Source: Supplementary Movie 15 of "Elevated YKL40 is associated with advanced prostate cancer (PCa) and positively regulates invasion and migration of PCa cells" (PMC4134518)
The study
The authors lower or raise the secreted glycoprotein YKL40 (CHI3L1) in human prostate cancer lines, and test migration, invasion and colony growth in culture.

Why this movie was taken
It belongs to the invasion assays on C4-2B, a castration-resistant line derived from LNCaP. By the text, Movies 15 and 16 are the overexpression pair: cells stably carrying a red fluorescent protein (RFP) control vector or a YKL40 vector (YKL.OE). By order this is probably the RFP control, but no label confirms it, and the figure legend and text disagree on panel order. Cells on Matrigel-coated wells were scratched with a 96-pin tool, then covered with more Matrigel. One greyscale IncuCyte view, 10× magnification, no fluorescence shown; images every 2 h, clock from day 0, 0:00 to day 2, 0:00. The pale vertical band is the scratch; the dark speckled overlay on both sides is not explained, but probably marks the area outside the initial scratch. Scale bar value not legible.

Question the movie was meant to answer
Do cells enter the Matrigel-filled gap over two days, how far, and does YKL40 level make a difference?

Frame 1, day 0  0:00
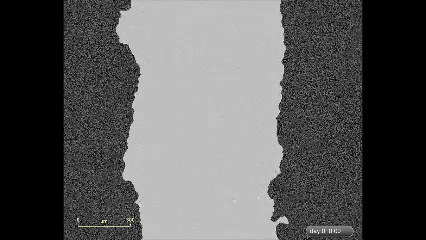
C4-2B cells, a castration-resistant prostate cancer line, have just lost a strip of their monolayer to the scratch pin, and the survivors on both sides now face a gap filled with Matrigel, a laminin- and collagen IV-rich basement-membrane gel. A free edge removes contact restraint on one side of each border cell. In other epithelial and carcinoma cells this favours Rac-driven protrusion toward the space, with integrins gripping the matrix and actomyosin pulling the body forward. Here, with gel below and above, cells must also squeeze through or digest matrix. In parental LNCaP cells, added MMP-9 makes them more invasive (PMC4190542), so entry reports invasion rather than simple gliding. YKL40 is a secreted, chitin-binding lectin without chitinase activity (PMC11190707), and the experiment asks whether more of it speeds that entry. By its order this well may be the RFP control, but nothing in the movie confirms it.

At time zero no invasion is visible. The gap is essentially cell-free, holding only a couple of refractile specks near one margin, probably debris or loose cells. The margins are scalloped, with rounded lobes and a small notch, probably where cohesive clumps tore away or held on, rather than active protrusions. The overlay conceals individual cells behind the margins, so the readout will be what crosses into the gap.

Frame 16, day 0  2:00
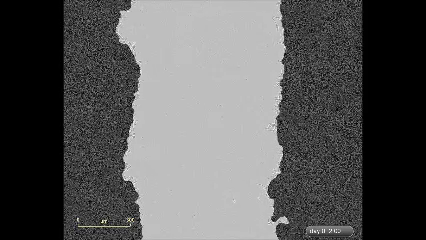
The border cells have begun pushing into the Matrigel within two hours. Phase-bright, textured cell material now fringes much of one margin and, more thinly, parts of the opposite one, where the gel was clear before. Because both margins advance, a sideways shift of the view is unlikely to explain it. The overlay outline has not moved, which supports reading it as the original scratch edge.

The advance is uneven. Most border cells have barely crossed, but one spot sends out a ragged tuft, perhaps one cell or a small group, and the middle of the gap stays empty. Two hours is too short for division to add much, so this is probably spreading and actin-driven protrusion by cells already at the edge. Some may be edge cells flattening again after being pulled by the pin. Matrix digestion is not yet needed to explain so short an entry, so sustained invasion remains to be shown.

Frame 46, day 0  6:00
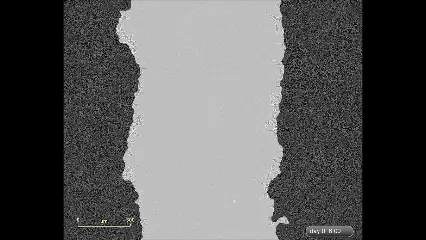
The border cells keep gaining ground on both sides, and more of them now take part. The tuft that led at two hours has barely moved its tip, while cells beside and behind it have entered, so it is now part of a broader cell-filled patch. Similar patches thicken along the opposite margin and in its upper recess, but the lobes lower down contribute little. Even the deepest entry covers only about a tenth of the gap.

Several border cells also extend thin, straight processes ahead of their bodies. One beside a lobe was already present at two hours and persists, lengthening slightly. In other work, an androgen-independent LNCaP derivative became more slender, less clustered and richer in pseudopods than its parent (PMC9706963), and these processes are probably actin-based extensions testing the gel for integrin grip before the body follows. The continued gain makes simple re-flattening after the scratch less sufficient as an explanation. Adhesion to neighbours probably holds the front together, since no cell has clearly detached. Matrix digestion remains plausible but unseen.

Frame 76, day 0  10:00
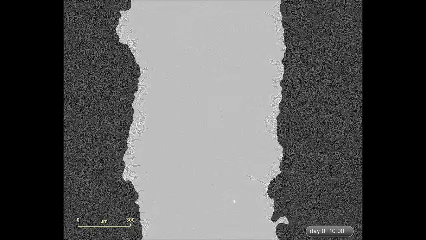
The border cells are now advancing as a broader front rather than from a few leading points. Between 6 and 10 hours the deepest tuft hardly moves its tip and the neighbouring patch gains little, while cells between and beside them push in, making the fringe more continuous on both sides. The opposite margin thickens over much of its length, and its lower part, nearly bare before, starts to contribute. The leaders are probably slowed by gel resistance or held by adhesion to neighbours, while cells behind spread into the space beside them. Division could now add a little, but no mitosis can be resolved.

The long process beside the lobe keeps extending, reaching roughly a seventh of the gap width, and looks more substantial. Its direction persists over hours, which suggests stable polarity and matrix grip, but its cell body has not clearly followed. Probing therefore still outruns invasion of cell bodies, and the middle of the gap remains empty.

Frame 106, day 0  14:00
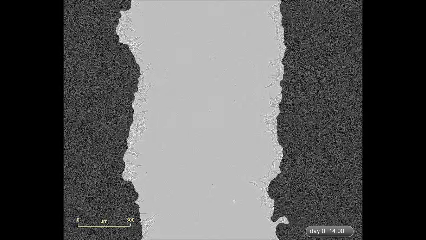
The C4-2B front keeps gaining ground slowly, mostly by filling in behind and beside its leaders. Cells thicken the fringe in the upper recess and at the lower end of the same margin, and along the lobe opposite, which was nearly bare. The deepest patch again adds little at its tip. The deepest cells are therefore still about a tenth of the gap in, while a typical stretch of front has entered only about 4% on the margin bearing the lobe and 6 to 7% on the other. Gel resistance and cohesion between neighbours remain the likely brakes.

The long process beside the lobe did not keep lengthening. By 12 hours its tip had drawn back and its angle had changed, with only slight, uncertain regrowth by 14, while cell material built up around its base. I earlier took it as a sign of stable polarity and grip; it now looks more like reversible probing, perhaps with actomyosin pulling the tip back or the body forward. Higher on that margin, a slender oblique process or spindle cell projects at 12 hours and persists at 14. No clear detachment is visible.

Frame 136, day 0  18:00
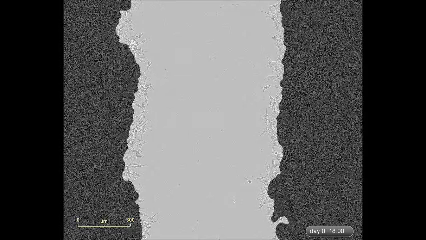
Two C4-2B cells now appear to be separating from the front, while the rest of it keeps advancing about as fast as before, by a little over 1% of the gap on each side since 14 hours. Beside the lobe, the long process loses its visible link to the margin by 16 hours, and by 18 hours a compact, rounded body sits about where its tip was, with clear gel behind it. My reading of reversible probing now looks incomplete: this was probably an elongated cell whose rear released as its body contracted forward. Mitotic rounding or early death could also explain the shape, and a thin tether could go unresolved. Higher on that margin, the slender oblique cell shortens and thickens, also apparently apart from the fringe.

Elsewhere, border cells extend fine processes from both margins, and the mid-margin patch becomes more spindly without clearly moving its leading edge. Cohesion is probably loosening locally, allowing single-cell entry. Both separating bodies have moved about 3% of the gap width deeper since 14 hours, faster than the front behind them, which fits forward pull after the rear lets go. Whether that travel continues is still open.

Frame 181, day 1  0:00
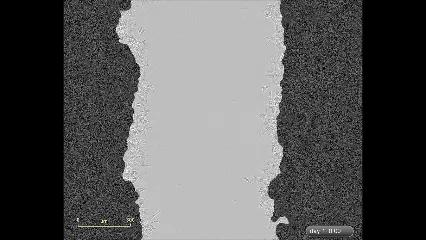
The compact C4-2B cell beside the lobe proves to be alive: by 20 hours it has stretched back into an oblique spindle, and it holds that shape to 24 hours. This argues against death and fits a cell that contracted, then repolarised. Mitotic rounding is not excluded, although two daughters cannot be made out. It still appears separate but has gone little deeper since 20 hours, while cells in the recess behind it fill in and narrow the space. The other separate cell, higher on that margin, stays put and becomes forked, as if probing the gel in more than one direction. In the upper recess opposite, a third spindle-shaped cell stands clear of the fringe from 20 hours.

In the mid-margin patch above the lobe, one cell becomes a small, dense round body at 20 hours, absent at 18 and gone by 22. This is probably brief rounding, perhaps for division, though a focus change could mimic it. Border cells on both sides send out more fine processes, including a lengthening fan at the lower end of the opposite margin. Probing is thus widespread, but at one day bodies remain close to the margins. Traction or matrix clearance probably limits invasion more than protrusion does.

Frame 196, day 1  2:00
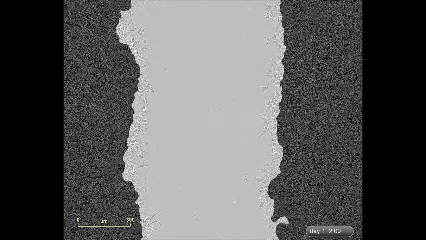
The C4-2B front is reshaping rather than invading over these two hours, since neither margin gains clear depth. The separate cell beside the lobe loses its crisp spindle outline and becomes shorter, fainter and more irregular, yet stays in nearly the same place. It has probably partly retracted or flattened, or shifted slightly out of focus in the gel, so its earlier spindle did not commit it to sustained forward movement. The higher separate cell keeps its oblique, forked form without going deeper.

Border cells on both sides keep their fine processes, including the fan at the lower end of the opposite margin, and one higher on that margin now angles along the front rather than straight into the gap. Actin-based probing therefore continues, but protrusions are probably not gripping or clearing enough matrix to bring bodies along. Two hours is a short sample, so this could also be a pause.

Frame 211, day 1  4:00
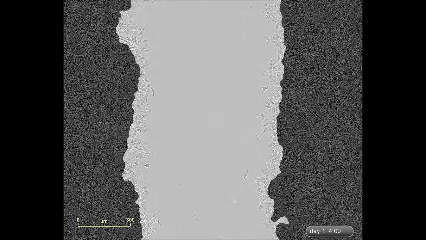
The C4-2B border cells are still turning over their protrusions while the front creeps on, gaining about half a percent of the gap width on each side in two hours. Entry since 24 hours has therefore slowed to roughly two thirds of its earlier pace, but it has not stopped. The separate cell beside the lobe regains a crisp, narrow outline, steeper than its earlier spindle, in nearly the same place. Its faint, irregular form at 2:00 was therefore a passing change of shape or focus, not a lasting collapse. The higher separate cell keeps its forked form and position.

Between these two cells, a straight oblique process lengthens modestly into the gel, and finer processes spread from the fringe just above it. On the opposite margin, the lower fan becomes shorter and sparser, while the process angled along the front curves further. Extension in some cells is thus offset by retraction in others, probably because new actin-based protrusions rarely gain enough integrin grip or cleared matrix to bring bodies forward.

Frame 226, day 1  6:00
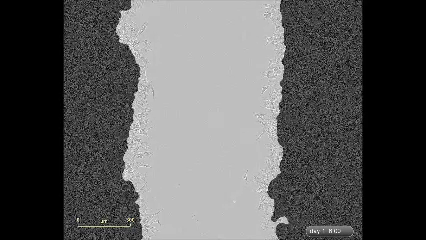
The C4-2B front shows a small local gain at one spot, while elsewhere protrusions keep turning over with little net entry. Between the two separate cells, the cluster of fine processes just above the straight oblique process becomes denser and more sharply branched, and its tips edge slightly deeper. The straight process itself keeps its tip in place but looks shorter and fainter toward its base, where cell material has gathered. Its tip may be holding on the matrix while the body catches up, though partial retraction or a focus change could look the same.

The higher separate cell stays put but becomes more compact, losing the thin arc that ran toward the margin. If that was a trailing tether, its link to the front has weakened; it could equally be a withdrawn probe. The cell beside the lobe barely changes. On the opposite margin, the lower fan regains several fine processes, so its earlier thinning was reversible. Probing remains vigorous, and grip or matrix clearance is still probably limiting.

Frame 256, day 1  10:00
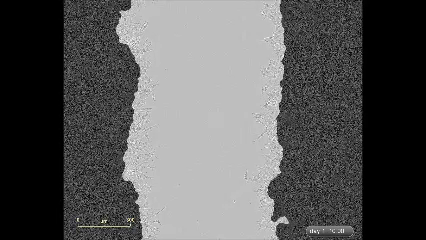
The C4-2B border cells speed up again, most clearly on the margin opposite the lobe, which gains nearly 2% of the gap width in four hours. Its middle stretch thickens and sends new fine processes into the gel, while the process that had curved along the front straightens by 8:00 and is replaced by short branches by 10:00. Its lower fan thins to one prominent, slightly longer process. Cells there probably reinforce some protrusions and withdraw others, as integrin grip would favour.

Between the two separate cells, the straight process extends again and its tip moves slightly deeper, so my reading of a fixed tip with the body catching up now looks less likely. The cell beside the lobe stays put, but cell material behind it advances and nearly reaches it by 10:00. It may be rejoining a front that has caught up, perhaps along gel it loosened, although matrix clearance is not visible. The higher separate cell becomes still more compact without going deeper, and the fringe closes in behind it too. The slow spell was therefore temporary, but bodies still enter slowly, and the middle of the gap stays uninvaded.

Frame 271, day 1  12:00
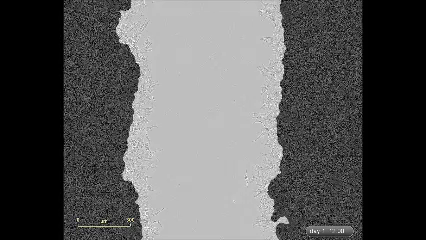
The C4-2B border cells make their fastest two-hour gain on the lobe-bearing margin since the first hours, a little over 1% of the gap width, with a smaller gain opposite. A patch well above the straight oblique process edges forward, the fringe behind the lobe fills in, and cells near the notch below it extend deeper. The higher separate cell, held in place for hours, is now embedded in a fringe that has caught up. The front is thus overtaking its own leader, as expected if leaders stall while followers fill in.

The straight process keeps its tip in place while its shaft becomes crisper and visibly continuous with cell material at its base. This fits an anchored, tensioned extension, although a focus change could sharpen it too. The cluster just above thins into finer, curved processes at about the same depth. The cell beside the lobe narrows again into a steep spindle without going deeper.

Opposite, some middle-stretch processes seen at 10:00 shorten or vanish, while the prominent lower one persists. The reinforcement I suggested there was thus only partly lasting, even as bodies behind keep coming.

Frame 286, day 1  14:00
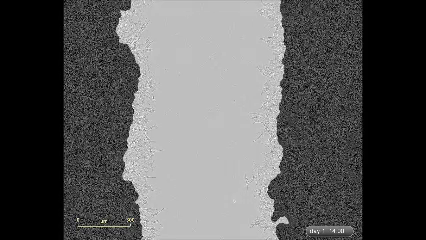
The C4-2B border cells are renewing their probes on both sides, while the front gains little depth. On the margin bearing the lobe, the cluster above the straight oblique process reorganises into several roughly parallel fine processes, with tips slightly deeper. Neighbouring extensions are probably reaching along a shared direction of grip or easier passage in the gel.

The straight process keeps its tip in place, but its visible link to the cell material at its base fades again. My reading of an anchored, tensioned extension is therefore less secure: the link may be thinning, or its base may be moving in and out of focus. The cell beside the lobe loses its steep spindle, becoming shorter and harder to distinguish from the fringe behind it. This supports rejoining a front that has caught up, though contact is unproven.

Near the notch below the lobe, new fine processes appear, and the opposite margin's lower fan fills out again. Protrusion remains vigorous, but the middle of the gap is still uninvaded.

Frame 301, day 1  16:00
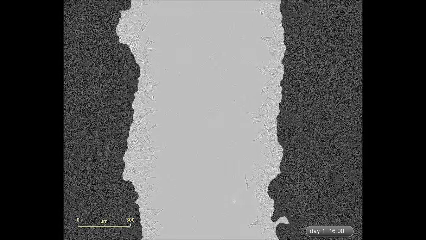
The C4-2B border cells are mostly bringing cell material up behind their existing probes, so the front fills in more than it deepens. On the margin bearing the lobe, the straight oblique process keeps its tip in place, but its exposed shaft is shorter and less crisp, and cell material now reaches its base. This revives the idea that its body is catching up with an anchored tip, although the fading link at 14:00 may have been partly a focus effect. The parallel processes just above become more compact, with only a faint tip slightly deeper. Higher up, a stouter wedge-shaped protrusion forms, probably a cell consolidating finer probes, as integrin grip would favour.

The cell beside the lobe returns to a steep spindle in nearly the same place, standing out again from the fringe; its rejoining, which I favoured at 14:00, is now less certain. Opposite, several fine processes shorten while one in the lower fan reaches further. Turnover therefore continues, and the middle of the gap remains uninvaded.

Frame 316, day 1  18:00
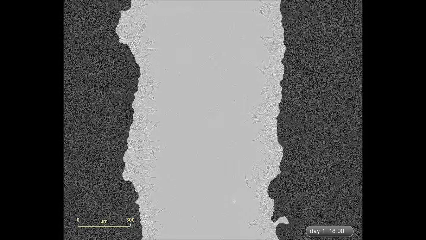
The C4-2B border cells spend these two hours reshaping their leading processes, with little net entry on either side. On the margin bearing the lobe, the cluster above the straight oblique process gathers into a denser, brighter clump at about the same depth, probably as a cell body contracts or draws in its finer probes. The straight process again keeps its tip in place while its shaft stays short and less distinct. That still fits an anchored tip, but the body has not clearly reached it.

The cell beside the lobe shortens and bends from a steep spindle into a hook without going deeper, so its long cycle of stretching and contracting still produces no sustained travel. The wedge higher on that margin loses its sharp outline, so the consolidation I suggested at 16:00 was not clearly lasting. Opposite, the lower fan's longest process shortens, while some short processes above it persist or sharpen. Weak grip or uncleared matrix remains the likely brake, and the middle of the gap stays uninvaded.

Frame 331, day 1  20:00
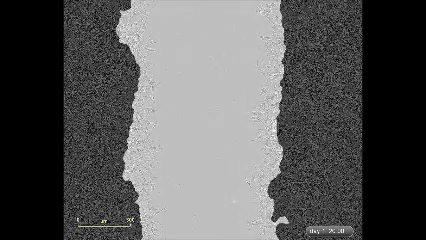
The C4-2B border cells reopen their probes rather than push the front substantially deeper. On the margin bearing the lobe, the dense clump above the straight oblique process spreads back into several roughly parallel fine processes, with tips slightly deeper than at 18:00. The contraction I inferred there was therefore reversible, and the cells probably re-extend actin-based protrusions along a similar path in the gel. The straight process again holds its tip in place, but its shaft is fainter, so whether its body is catching up remains unresolved.

Higher on that margin, a forked process becomes thinner and turns partly along the front, so it searches sideways without clear gain. The cell beside the lobe loses its hook for a more compact, irregular form in the same place. Opposite, the lower fan again extends a longer process. Tips recover ground faster than bodies follow, which keeps grip or matrix clearance as the likely brake; the middle of the gap stays uninvaded.

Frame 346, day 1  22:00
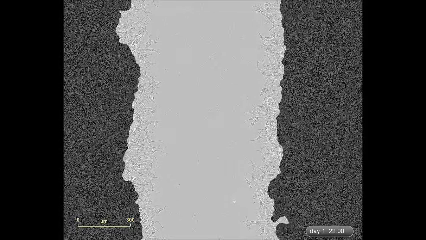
The C4-2B border cells make their clearest move near the notch below the lobe, where a branched process that had been extending for hours pushes about 3% of the gap width deeper, well ahead of the front around it. Its textured trunk still reaches back to the fringe, so it probably belongs to one or a few cells that have found grip or an easier path in the gel. This is the kind of sustained entry the other leaders lack.

Above the straight oblique process, the parallel processes give way to a denser, irregular branched group near their former tips, slightly deeper, with clearer gel along its lower side. Cell bodies have probably moved up along the path their probes took, pulled by actomyosin against integrin grip. Contracted processes could look similar, and separation from the front is not established.

The straight process holds its tip nearly in place while its base again appears joined to cell material, so the faint shaft at 20:00 was probably not a lasting loss of connection. The cell beside the lobe stays put. Opposite, the lower fan shortens again. The middle of the gap remains uninvaded.

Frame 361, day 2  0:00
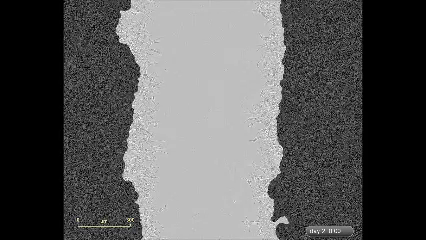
The C4-2B border cells end the two days still entering slowly, gaining about 0.7% of the gap width on each side in these last two hours while they re-extend their probes. On the margin bearing the lobe, the dense group above the straight oblique process reopens into curved fine processes at about the same depth. Its compaction at 22:00 was therefore at least partly reversible contraction, which weakens my reading that cell bodies had moved up. The straight process thickens and its tip edges forward, so its grip is lasting but not fixed. The cell beside the lobe stays put as fringe material crowds behind it. Near the notch, the leading branch now looks star-shaped, about a fifth of the gap in, and is joined to the fringe only by a thin strand, as if a cell were starting to separate. Opposite, border cells extend more fine processes from the upper and middle stretches.

Over 48 hours, the cells have filled roughly a seventh of the gap from each side, while the middle remains uninvaded. This invasion is slow and mostly collective, probably limited by grip, matrix clearance or cohesion; division's contribution is unresolved. Any YKL40 effect requires comparison with the paired movie.

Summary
C4-2B cells bordering the scratch invade Matrigel by extending thin, probably actin-based processes and slowly filling in behind them. Traction probably depends on integrins and entry on matrix clearance, but neither is visible here. The gap begins essentially cell-free. By 2 h border cells enter from both sides, and by 14 h a fringe lines much of each margin, averaging about 5% of the gap width, with the deepest cells about a tenth in. Near the lobe, two cells appear to separate by 16–18 h. The one beside the lobe contracts, then re-stretches by 20 h, which argues against death. From 24 to 28 h the front slows without stopping, then resumes. From about 30 h a process near the notch pushes steadily ahead and by 48 h is about a fifth of the gap in. At 48 h a dense fringe covers roughly a seventh of the gap from each side, and the middle remains uninvaded. Invasion is thus slow and mostly collective, with probing much faster than body entry. Division's contribution is unresolved; in PC-3 prostate cancer scratch assays without gel, both motility and division drive closure (PMC4506581).

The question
This movie answers the question partly. C4-2B cells do enter the Matrigel-filled gap: the mean depth per side is about 5% of its width at 14 h, 8% at 24 h, 10% at 34 h and 14% at 48 h, and they do not close it. The hidden monolayer and unreadable scale prevent cell counts or a speed in micrometres, and growth may add to the advance. Whether YKL40 matters is not answered by this movie alone. In the paired movie (16) the front reaches only about 7% per side by 48 h, half as far. That is one well each, with more debris in the other gap and no label saying which carries YKL40, so it shows a difference but not its direction. Labelled replicate wells and a check on proliferation are needed.

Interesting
First, the advance is nearly steady. It runs at about 0.4% of the gap per side per hour for 6 h, then about 0.3%, apart from a slower spell (0.16%) at 24–28 h, and nearly two thirds of the entry comes after 14 h. A short early burst may be spreading, followed by a matrix-limited or growth-assisted crawl. The pace is fairly certain, its cause not. Blocking division, and separately inhibiting metalloproteinases, would test it.

Second, being ahead does not mean going further. The cell beside the lobe and another higher on that margin move about 3% of the gap deeper as they separate at 14–18 h, then keep changing shape in nearly the same place until the fringe reaches them. A third isolated spindle in the opposite upper recess does the same from 20 h. By contrast, the branch near the notch keeps going, covering about 15% of the gap between 28 and 48 h. It may have found cleared or softer gel. The difference is fairly certain, true separation less so. Confocal imaging of membrane-labelled cells in fluorescent, quenched collagen IV could reveal tethers and digestion.

Third, the straight process holds its tip from 34 to 42 h, then creeps forward by about 2% of the gap by 48 h, while its shaft changes and neighbours re-extend in parallel. Over the same hours the front behind gains about 4%, so it is catching up. Lasting adhesions or matrix tracks could explain this; confidence is low to moderate. Imaging tagged paxillin with matrix fibres, plus integrin blockade, would test it.

